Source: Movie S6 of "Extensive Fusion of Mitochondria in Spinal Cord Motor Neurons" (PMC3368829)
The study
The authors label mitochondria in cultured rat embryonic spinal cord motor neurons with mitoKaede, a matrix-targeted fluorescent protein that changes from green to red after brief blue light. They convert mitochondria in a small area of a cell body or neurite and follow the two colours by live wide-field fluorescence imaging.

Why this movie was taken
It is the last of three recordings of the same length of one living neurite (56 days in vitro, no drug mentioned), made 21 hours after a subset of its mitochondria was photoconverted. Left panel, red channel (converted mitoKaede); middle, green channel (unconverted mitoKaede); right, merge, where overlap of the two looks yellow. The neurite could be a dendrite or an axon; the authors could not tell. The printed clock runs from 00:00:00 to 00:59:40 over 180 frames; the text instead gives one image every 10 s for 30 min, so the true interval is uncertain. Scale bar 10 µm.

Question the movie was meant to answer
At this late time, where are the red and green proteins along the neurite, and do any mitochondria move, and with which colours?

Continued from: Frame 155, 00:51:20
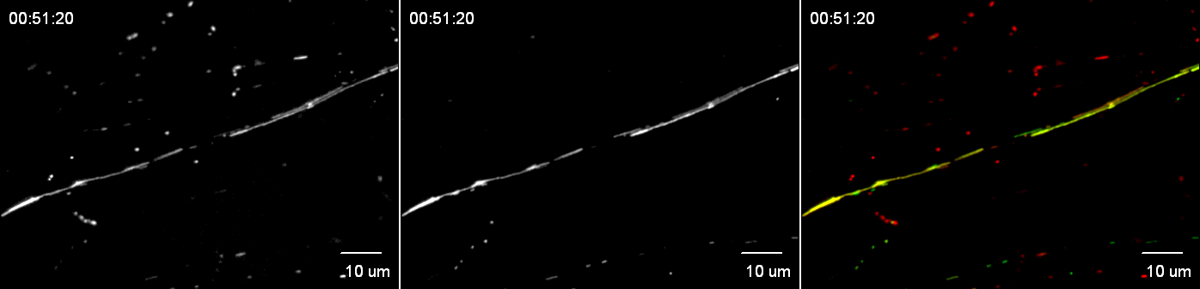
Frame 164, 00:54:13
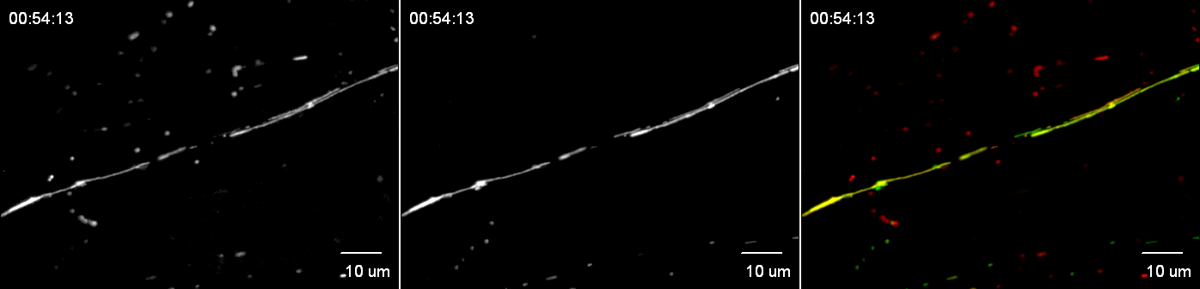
The mitochondrion that exchanged matrix with the parked organelle returns to it. It moves about 3 µm toward the gap by 51:53, lies at the organelle's near end by 52:20 (near 0.1 µm/s by the printed clock), and rests about 2 µm along it until 53:20 or later, while the cluster dims behind it. Its colours are now close to the organelle's, so a second fusion could no longer be told from overlap. At 54:00 it bridges the organelle and the cluster as a thin strand, and by 54:13 it is back on the organelle, with about 2 µm clear again. The organelle itself hardly moves; this partner makes and breaks the apparent connection.

Beyond the lower swelling, the dim mixed mitochondrion reaches the dense mitochondria below by 51:53. The small unconverted-only one beside it reverses instead and moves back in steps, about 7 µm, joining visually with a similar small body at the swelling's flank by 54:13. Its return without converted signal shows no mixing with its recent companion. A patch with both forms also stands out from the dense mitochondria by 54:00, perhaps the same dim mitochondrion returning.

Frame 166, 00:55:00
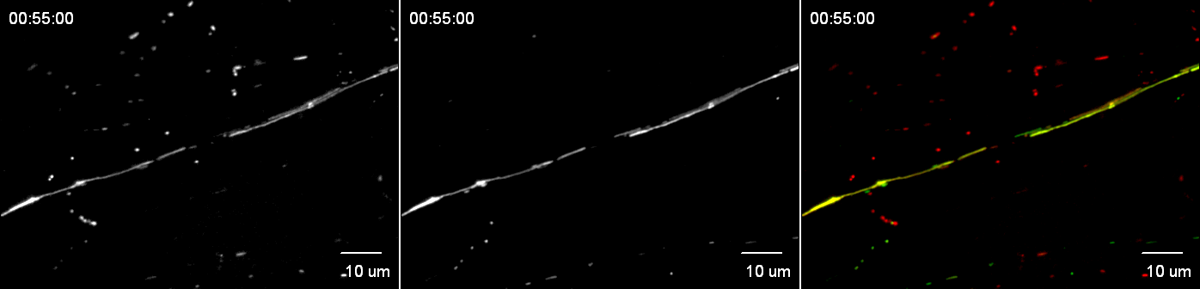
Two small unconverted-only mitochondria that met at the lower swelling's flank separate again. One slips about 1 µm along the strand by 54:40 and nearly 2 µm more by 55:00, moving away from the gap (roughly 0.04, then 0.08 µm/s by the printed clock), while the other stays on the flank. They were separate before they met, so they were probably only lying against each other, although a brief fusion of two bodies with the same colour would leave no trace. Repeated reversals probably reflect opposing kinesin and dynein activity. The patch with both forms that had emerged from the dense mitochondria beyond moves back toward them by 55:00.

The mitochondrion visiting the parked organelle returns to the lower cluster. It slides to the organelle's near end by 54:40, and by 55:00 the organelle is thin and even there while the cluster's tip extends and brightens in both channels. The visitor carries almost as much converted as unconverted signal, like the organelle, so its shape shows that they have parted, but its colour cannot show whether they exchanged contents again.

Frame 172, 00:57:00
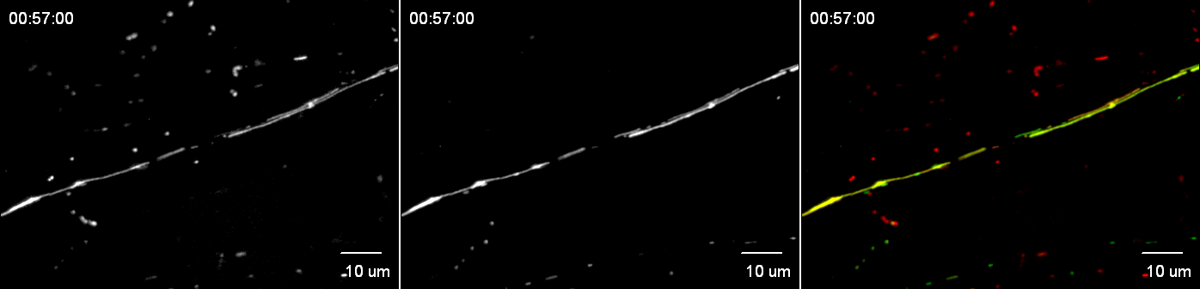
The unconverted-rich mitochondrion left on the lower swelling's flank now sets off toward the gap, opposite to the small one that slipped away by 55:00, so the pair split in both directions. It moves about 1 µm or less by 55:13, another 3–4 µm by 55:40, and 5–6 µm more by 56:00 (accelerating to nearly 0.3 µm/s by the printed clock), a burst that probably reflects motor-driven transport. It stops just short of the unconverted-rich patch at the lower edge cluster's tip, holds to 56:40, then slips back 1–2 µm by 57:00. The halt may reflect crowding or docking, and the slip a brief pull by opposing motors.

The swelling loses its flank patch but keeps its core with both forms, so their overlap was probably side-by-side contact rather than stable fusion. The traveller stays strongly unconverted, though brief exchange could be hidden. The parked organelle stays largely in place, still separate from the cluster and carrying both forms.

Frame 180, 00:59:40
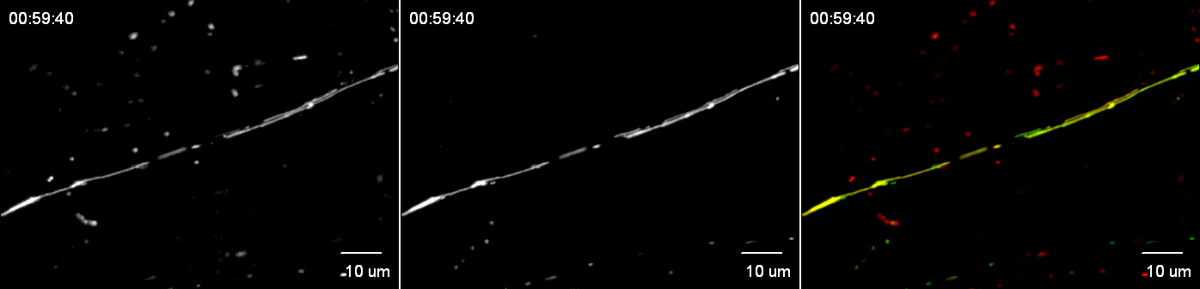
The mitochondrion that had exchanged matrix steps once more from the lower cluster onto the parked organelle and travels its whole length. It spans the roughly 2 µm separation from 57:20 to 58:00, occupies the organelle's near end by 58:20 and its far end by 59:20, and lies beyond it by 59:40 (near 0.1 µm/s by the printed clock). It carries both forms itself, with a converted-to-unconverted ratio near 0.85; the small converted-rich spot already parked where it ends adds only part of the converted signal. The organelle is left even, with both forms, so the two are not stably joined. Their mixtures are now too similar to reveal any further exchange.

The unconverted-only mitochondrion that slipped back at 57:00 retreats about 4 µm by 58:00 and has probably passed the swelling by 58:33. The small body below reverses, slides past the swelling to its gap side by 59:20, then drops back.

The recording ends with both proteins along most of the neurite. Traffic includes unconverted-only and mixed mitochondria, and most meetings end in passing. The one clear exchange shows that mixing by fusion still happens at this late time, but needs more than contact.

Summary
The neurite keeps most of its mitochondria parked in long, crowded strands, while a few shuttle between and past them. Converted and unconverted mitoKaede overlap along most of the neurite from 00:00 to 59:40, but strands richer in one form persist beside each other. Traffic runs both ways, with pauses and reversals, at roughly 0.03–0.4 µm/s by the printed clock and perhaps twice that in reality, probably through kinesin and dynein working intermittently. Travellers are of two kinds. Some show no detectable converted protein; one of these travels the whole view from the lower to the upper end (about 27:00–49:20), and another goes the opposite way (13:00–31:20). Others carry both forms, including a dim one that crosses the view from about 31:20 to 52:00, and a bright one that starts near the upper end, crosses the gap at 18:39–19:40 and then shuttles across it repeatedly. This shuttler visits the parked organelle at the gap's edge at 26:20–28:20 without changing. On its next long visit (41:20–48:39) the two exchange matrix between 46:00 and 46:40, then part by 49:20 with their new mixtures. The parked organelle itself drifts several micrometres across the original gap.

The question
Largely answered. Both forms lie along nearly the whole neurite, in the same places at wide-field resolution. Some mitochondria move, in both directions, and carry either unconverted protein alone or both forms. Gap crossings show this best, because no neighbours mask the colours: at 19:00 and 28:40–29:40 the shuttler has converted signal at about 40% of its unconverted signal, while the crosser at 34:00–35:00 has none. No traveller with converted protein alone was clearly seen. The parked organelle with both forms also creeps. Fusion is the likely main source of the overlap: in the recording made just after conversion most converted mitochondria had almost no unconverted signal, and here one exchange is caught as it happens. Newly imported, unconverted protein could still contribute.

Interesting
Parked organelle and shuttler converge in colour within 40 s. The organelle's converted-to-unconverted ratio falls from about 1.2 to 0.97 and the shuttler's rises from about 0.4 to 0.85, while neighbouring strands do not change. This fits brief fusion followed by fission, as proposed for renewing parked mitochondria in neurites (PMC8216566). I am fairly confident of the exchange, less of its membrane steps. Super-resolution imaging with a photoactivatable matrix marker, with mitofusin or OPA1 altered, would test it.

Most meetings do not mix. The same pair met earlier for about two minutes without change, and an unconverted-only visitor spent about five minutes on the organelle (41:20–46:20) and left unmixed. Fusion may depend on the state of its fusion proteins or membrane potential, or simply be rare per encounter. Confidence is good for these cases, because colours were read with the traveller alone, but exchange between like-coloured mitochondria cannot be seen.

Unconverted-only travellers persist 21 hours after conversion. They may have come recently from outside the converted area, or fuse less. I am sure of their presence, unsure of the cause. Converting single travellers and following them for hours would separate these explanations.

